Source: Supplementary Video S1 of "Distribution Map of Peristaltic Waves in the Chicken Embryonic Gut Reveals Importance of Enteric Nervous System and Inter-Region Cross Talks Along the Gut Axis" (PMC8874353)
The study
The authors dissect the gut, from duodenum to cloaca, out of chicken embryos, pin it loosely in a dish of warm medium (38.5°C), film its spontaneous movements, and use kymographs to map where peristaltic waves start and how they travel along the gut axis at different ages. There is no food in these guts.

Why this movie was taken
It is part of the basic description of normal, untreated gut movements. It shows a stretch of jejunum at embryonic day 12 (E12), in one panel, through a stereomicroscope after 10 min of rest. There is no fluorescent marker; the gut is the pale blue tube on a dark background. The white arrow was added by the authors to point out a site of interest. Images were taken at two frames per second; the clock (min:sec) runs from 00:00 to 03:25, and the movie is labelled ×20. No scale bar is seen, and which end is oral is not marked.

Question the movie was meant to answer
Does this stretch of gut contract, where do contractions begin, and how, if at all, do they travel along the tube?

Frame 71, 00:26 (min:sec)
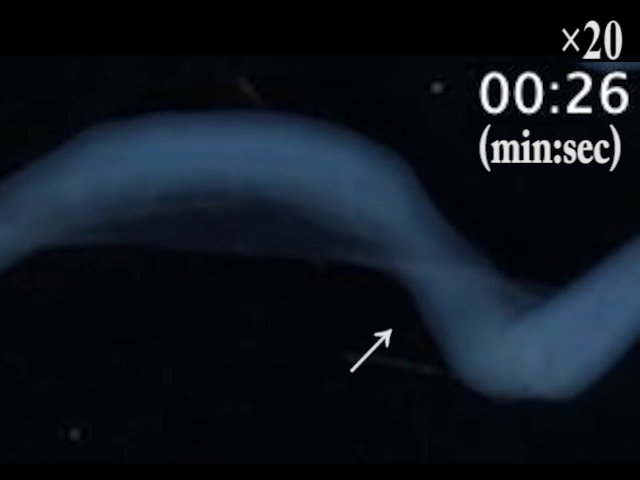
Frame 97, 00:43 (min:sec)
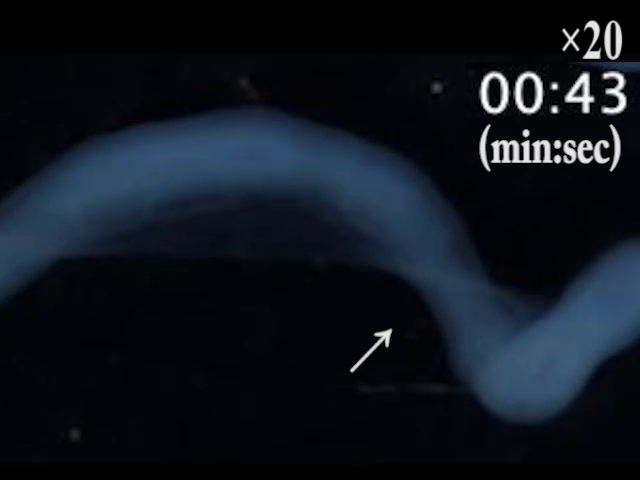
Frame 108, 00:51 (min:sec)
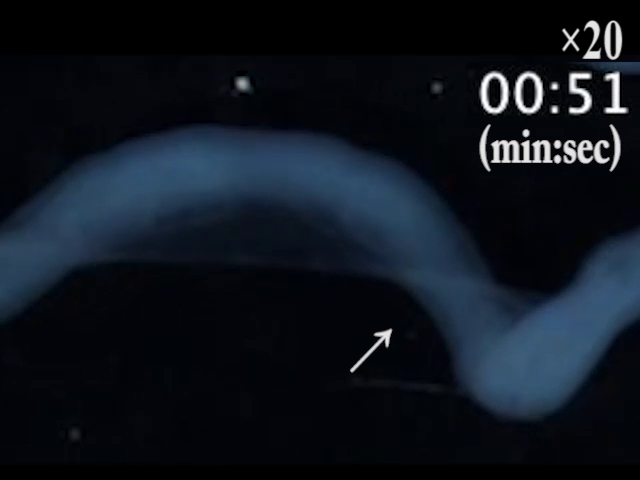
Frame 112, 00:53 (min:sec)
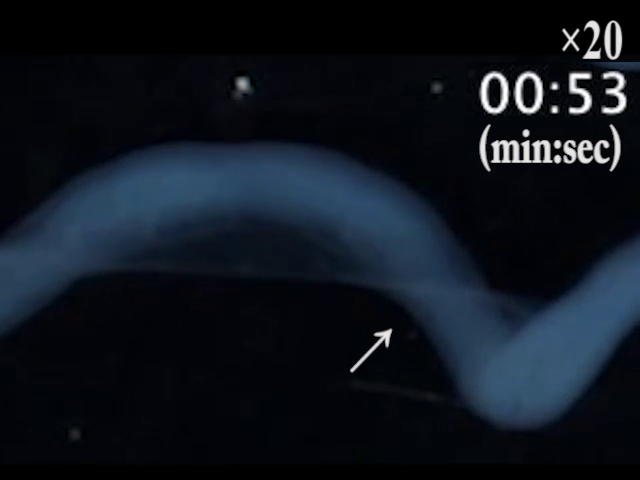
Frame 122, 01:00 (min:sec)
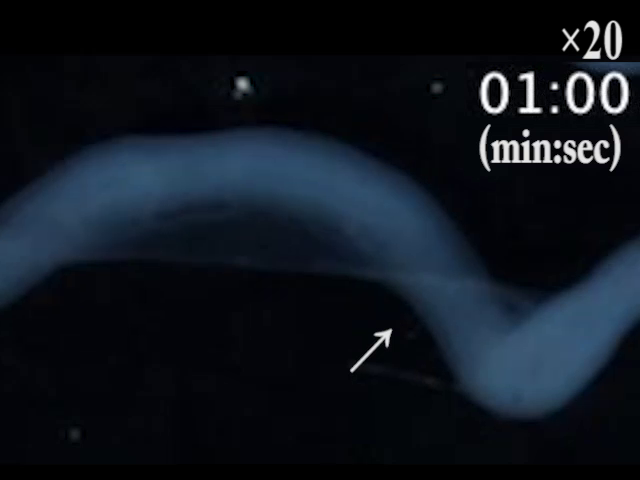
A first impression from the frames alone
Two start places across a fold fire almost together in three of three cycles, with a lag that may vary. Seen: the arrowed limb slims from about 00:21, 01:31 and 02:39, and the outer wall beyond the kink notches within a few seconds each time, while a full bend segment still separates the two. The descending front is too slow to have carried the signal. The lag read by eye varies (roughly 9, 2 and 4 s, with several seconds of error). A fixed lag would suggest one site driving the other; a varying lag fits two oscillators that pull each other into step, or a shared mechanical trigger. Inference: because the fold brings the two limbs side by side under shared mesentery, coupling could act across the fold (pull, contact or trapped fluid) and not along the tube. Three cycles cannot exclude chance matching of periods.

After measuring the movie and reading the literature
Two nearby gut contraction sites start almost together
In one unfed embryonic chick gut, two spots about a millimetre apart on either side of a bend began to narrow within a few seconds of each other in three of three cycles, sooner than a visible contraction could travel between them, but whether they are coupled, and whether the bend matters, was not tested.

What is not tested comes first. Coupling between the two sites, and any role of the fold, cannot be tested in this movie: it has one pair, one gut and three consecutive cycles, no calcium signal and no straightened control. A chance simulation without extra coupling came out against my preferred reading: a lag within 3 s in about 14% of pairs, but three in a row in 3% or less. It is noisier than a regular clock, and the pair was chosen after looking, so I give it limited weight.

What is seen: in three of three cycles the arrowed limb and the gut just beyond the kink start to narrow within a few seconds of each other. Half-narrowing falls at 23.2 and 25.2, 90.9 and 92.9, and 160.6 and 160.6 s; other thresholds give lags from -2.7 to +6.9 s. The reader's varying lag is not resolved. The sites are 170 px apart, and fronts on the first limb move at 5-7.5 px/s, so a wave would need 23-34 s. The descending front reaches the lower limb 10-13 s after the second site starts. A wave of the visible kind did not carry the signal.

What weakens this: beyond the kink the outward front is slower (3-4 px/s), and extending it backwards puts the start 1-9 s before the arrowed limb. The front from the second site into the bend is faint, and absent at S 600 in cycle 1. The second site is thus not proven to be a two-way origin, and the first seconds of the notch may be folding, although it later travels outwards as a narrowing.

Other movies: in an ENS-ablated stretch without a hairpin, two origins start 4 and 5 s apart in two cycles and the pair is then lost. Under TTX two origins drift from 5 to 21 s apart in five cycles (crude measure). So near-coincidence can occur without a hairpin and need not be a lock, but both cases are treated guts. No other untreated pair was measured.

The likely account is ordinary: neighbouring origins of similar period in an excitable tube, with waves that annihilate and reset rhythms (in caecum). The nearest paper opened is the commentary PMC9465477. The source paper's Figure 1C marks only the arrowed origin; Figures 2, 3, S2 and S3 map many origins but no lags. What is left is a measured lag in one gut. A ten-minute recording of the same gut before and after straightening, with lags for all neighbouring pairs, would decide.

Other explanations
1. Mechanical or fluid coupling across the fold (pull, contact, trapped fluid): fits small lags in 3 of 3 cycles and the low simulated chance; nothing in the movie tests it, and near-coincidence without a hairpin fold was seen in 1 treated gut. About 17%.
2. Passive crease first, or edge error at the kink: when the arrowed limb narrows, the bend may fold at once, which gives zero lag; the inward front is weak, the lag depends on threshold, and the outward line does not extrapolate to the measured start. Against: the notch becomes a travelling narrowing in 3 of 3 cycles. About 11%.
3. Shared remote trigger, or fast electrical conduction with slow mechanical fronts: fits a near-constant lag; no calcium or voltage data. About 9%.
4. One wave at the visible speed through a hidden part of the fold: a path cannot be shorter than the 157 px straight line in projection, so it would need at least 23 px/s against 5-7.5 px/s. About 3%.

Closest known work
Nearest: PMC9465477 (opened), a commentary on this paper; a model with nucleation, refractory time and annihilation makes persistent neighbouring origins. Same: several origins side by side with no special coupling. Differs: no lags between neighbours; my crude version of such a model seldom gives three small lags.
PMC11903454 (opened in part): chick caecum, faster sites reset slower neighbours through passing waves. Differs: caecum, no near-zero-lag pair.
PMC5319669 (passages): nucleation and annihilation in chick gut E5-E9, many sites along the midgut at E9. Differs: younger, no lags in the passages read.
PMC12373395 (passages): two muscle organoids come into phase through smooth muscle or fusion. Differs: organoids.
PMC4740389 and PMC5147819: title and opening only.
What is left as new: a measured lag of a few seconds between two sites about 1 mm apart, 3 cycles, 1 gut.

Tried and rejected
Fixed-midline kymograph at threshold 60 lost the dim arrowed limb, replaced by a tracked midline at threshold 45. Outer-edge curvature showed the notch travelling but was too noisy for onset times. Frozen title frames 1-30 were left out; the clock was scaled linearly (205 s over 310 frames). Brightness was too weak in this movie to time the second site. Digitising the dots of Figure S3 for lags was not possible, as figure files are not in the sandbox. Correction to my first draft: front speeds are 5-7.5 px/s on the first limb and 3-4 px/s beyond the kink, not 5-6 throughout; the second front's inward arm is weak; the lag depends on the method. Not run: calcium or voltage imaging, straightening, cutting the mesentery (need new experiments).

